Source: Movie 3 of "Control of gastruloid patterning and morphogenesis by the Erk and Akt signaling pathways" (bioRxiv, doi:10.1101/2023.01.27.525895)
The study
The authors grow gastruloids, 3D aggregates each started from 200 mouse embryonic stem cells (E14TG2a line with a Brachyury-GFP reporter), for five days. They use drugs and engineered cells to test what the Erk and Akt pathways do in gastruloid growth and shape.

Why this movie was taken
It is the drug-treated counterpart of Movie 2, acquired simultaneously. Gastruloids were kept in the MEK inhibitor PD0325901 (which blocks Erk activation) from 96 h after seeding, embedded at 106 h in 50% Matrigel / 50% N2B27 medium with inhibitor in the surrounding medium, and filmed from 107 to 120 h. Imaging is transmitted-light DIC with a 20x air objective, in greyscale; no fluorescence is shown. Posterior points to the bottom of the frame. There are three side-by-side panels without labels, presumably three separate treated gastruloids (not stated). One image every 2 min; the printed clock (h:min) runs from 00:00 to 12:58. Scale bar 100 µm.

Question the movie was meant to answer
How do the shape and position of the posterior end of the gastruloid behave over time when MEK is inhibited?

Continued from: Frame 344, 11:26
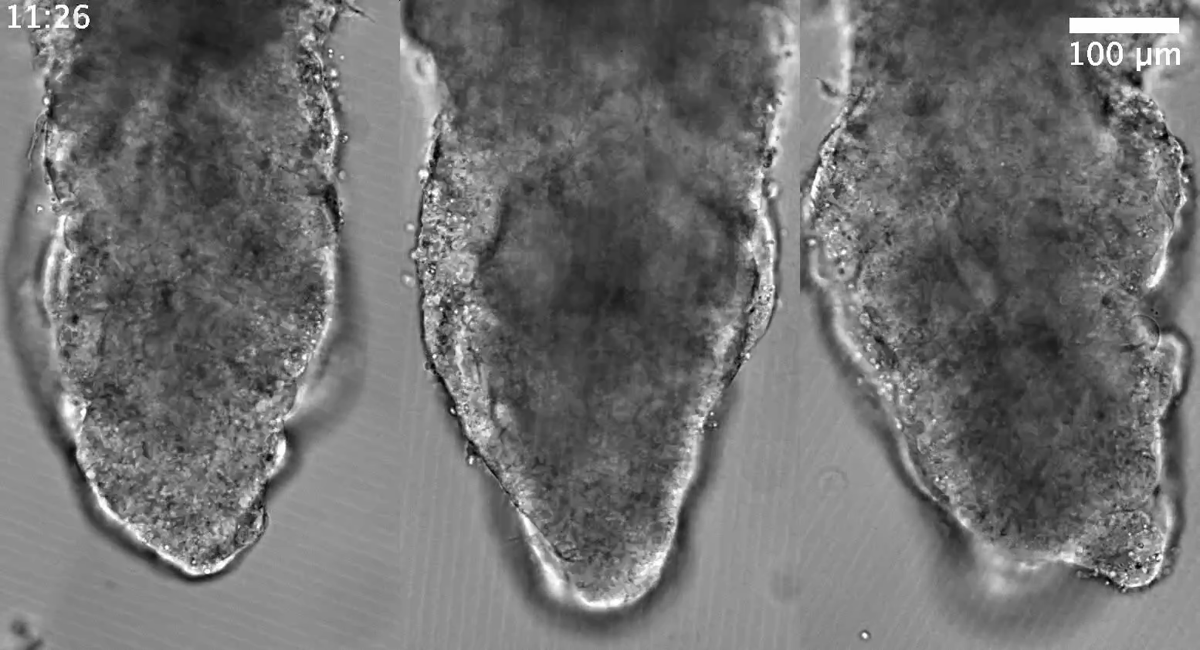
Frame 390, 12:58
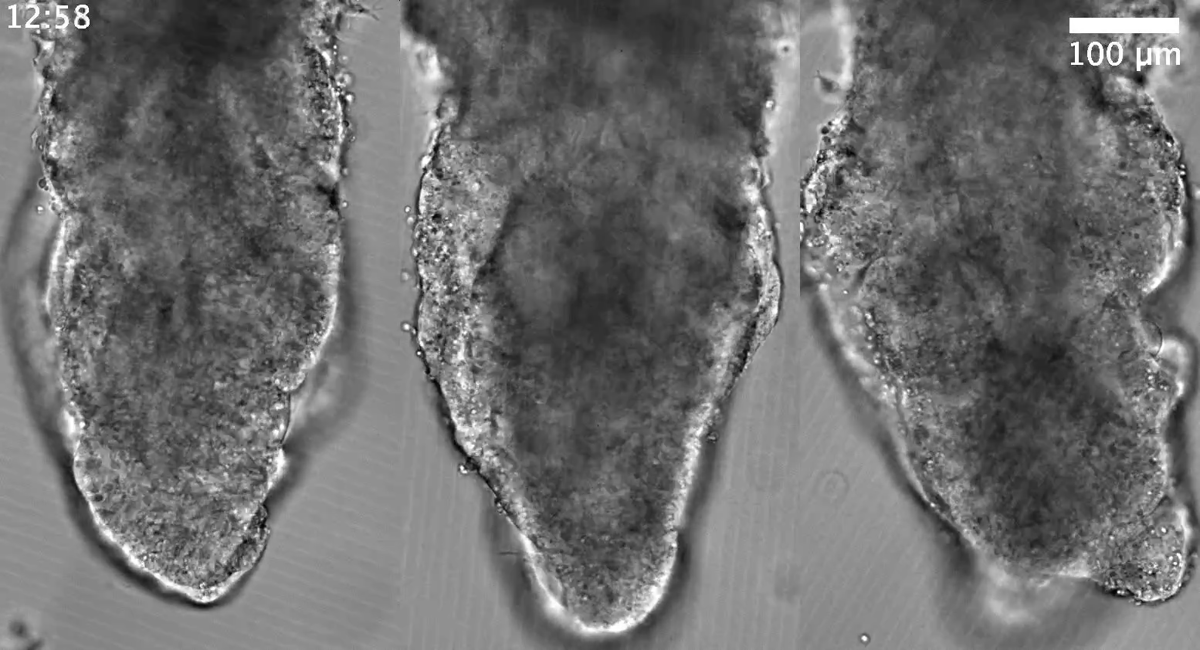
The posterior ends are still elongating after nearly 24 h of MEK inhibition, so strong Erk activation is probably not needed to keep this late extension going, although the drug's effect on Erk is not measured here. In 92 min the left tip gains about 24 µm and the middle about 22 µm, so their rate has held near 15 µm/h. Totals over 13 h are roughly 200–270 µm, similar to the 190–260 µm of the untreated gastruloids filmed in parallel. Earlier treatment can differ: gastruloids given this inhibitor from 72 h became smaller and shorter (PMC13535096).

In the middle gastruloid, one flank fragment moves about half as far as the tip and a cell on the other flank only about 6 µm, so the narrow core still advances past a lagging surface.

The left bleb hardly moves as the tip grows past it, so it now lies along the flank of a sharper tip.

In the right gastruloid, the side lobe gains only about 12 µm posteriorly but shifts sideways as much, becoming wider and rounder between deeper clefts. Beside it, the blurred dome on the original axis has moved farther and now reaches at least as far posteriorly. The main end therefore probably persists out of focus, with the lobe as a lateral outgrowth, and does not appear to have been replaced by it.

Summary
Mouse gastruloids build a head-to-tail axis from stem cells alone. Other work places progenitors in the posterior end that supply neural and mesodermal cells, with FGF signalling through MEK to Erk; active Erk is concentrated posteriorly (PMC13535096). Here MEK was inhibited from 11 h before filming, yet all three posterior ends advanced throughout. From 00:00 to 12:58 the left tip gained about 225 µm, the middle about 270 µm and the right at least 200 µm. Speed fell from roughly 20–25 µm/h early to about 15 µm/h late.

The left and middle ends became narrower and more conical: 100 µm behind the tip, the middle narrowed by about a quarter and the left by 10–20%. Tissue just behind each tip moved with it, while tissue 300 µm anterior moved about half as fast early and a fifth to a half as fast late, so most lengthening lay behind a coherent terminal cap. Convergence probably contributed, as in other gastruloids, where cell rearrangement accompanies division (PMC10866519). Surface cells and fragments on the middle flanks lagged the core beside them, probably through drag. The right gastruloid formed a translucent wedge by about 05:30, filled it with textured tissue by 07:34, and ended with a side lobe, while its axial end continued out of focus.

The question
With MEK inhibited, the posterior end keeps moving posteriorly and sharpens; comparing 00:00, 06:32 and 12:58 shows the advance in all three and the taper in the left and middle. The untreated gastruloids of Movie 2 advanced a similar 190–260 µm and also slowed, but kept broader, rounder ends (late tip radius about 90–130 µm, against 65–80 µm in the left and middle treated ones). Late MEK inhibition therefore changes the shape of the posterior end more than its advance. The right gastruloid cannot be judged for shape, because its axial end left the focal plane. Residual Erk activity is not measured, the axis was already established before filming, and three gastruloids per condition are few. With the same inhibitor from 72 h, gastruloids were smaller and shorter with less Brachyury reporter (PMC13535096), so timing probably matters.

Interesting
1. A side lobe forms in the right gastruloid (04:30–12:58) while a blurred dome advances on the original axis at about 17 µm/h (clear from 09:52). Tissue may be bulging through a weak surface or softer gel, or the end may be splitting. Both structures are clear; the cause is not. Optical sections with Brachyury-GFP in many treated and untreated gastruloids would show which contains progenitors and whether the drug makes lobes commoner.

2. A paler, granular layer borders the dark core along both flanks of the middle gastruloid (clear by 09:52 and 12:58), and the core seems to slide out between these layers. Neural and mesodermal tissues may be separating, though thickness or focus could produce the boundary. I am fairly sure of the boundary and unsure of its meaning. Sox2 and Tbx6 staining with optical sections would test this.

3. Rounded cells or fragments gather on the anterior flanks, and spiky processes appear there, from about 05:10 in the left gastruloid and by 11:26 in the right. These could be dying or extruded cells and cells reaching into Matrigel. I am fairly sure they appear, but not of their identity. Caspase-3 staining, a membrane reporter and gel-free controls would help.

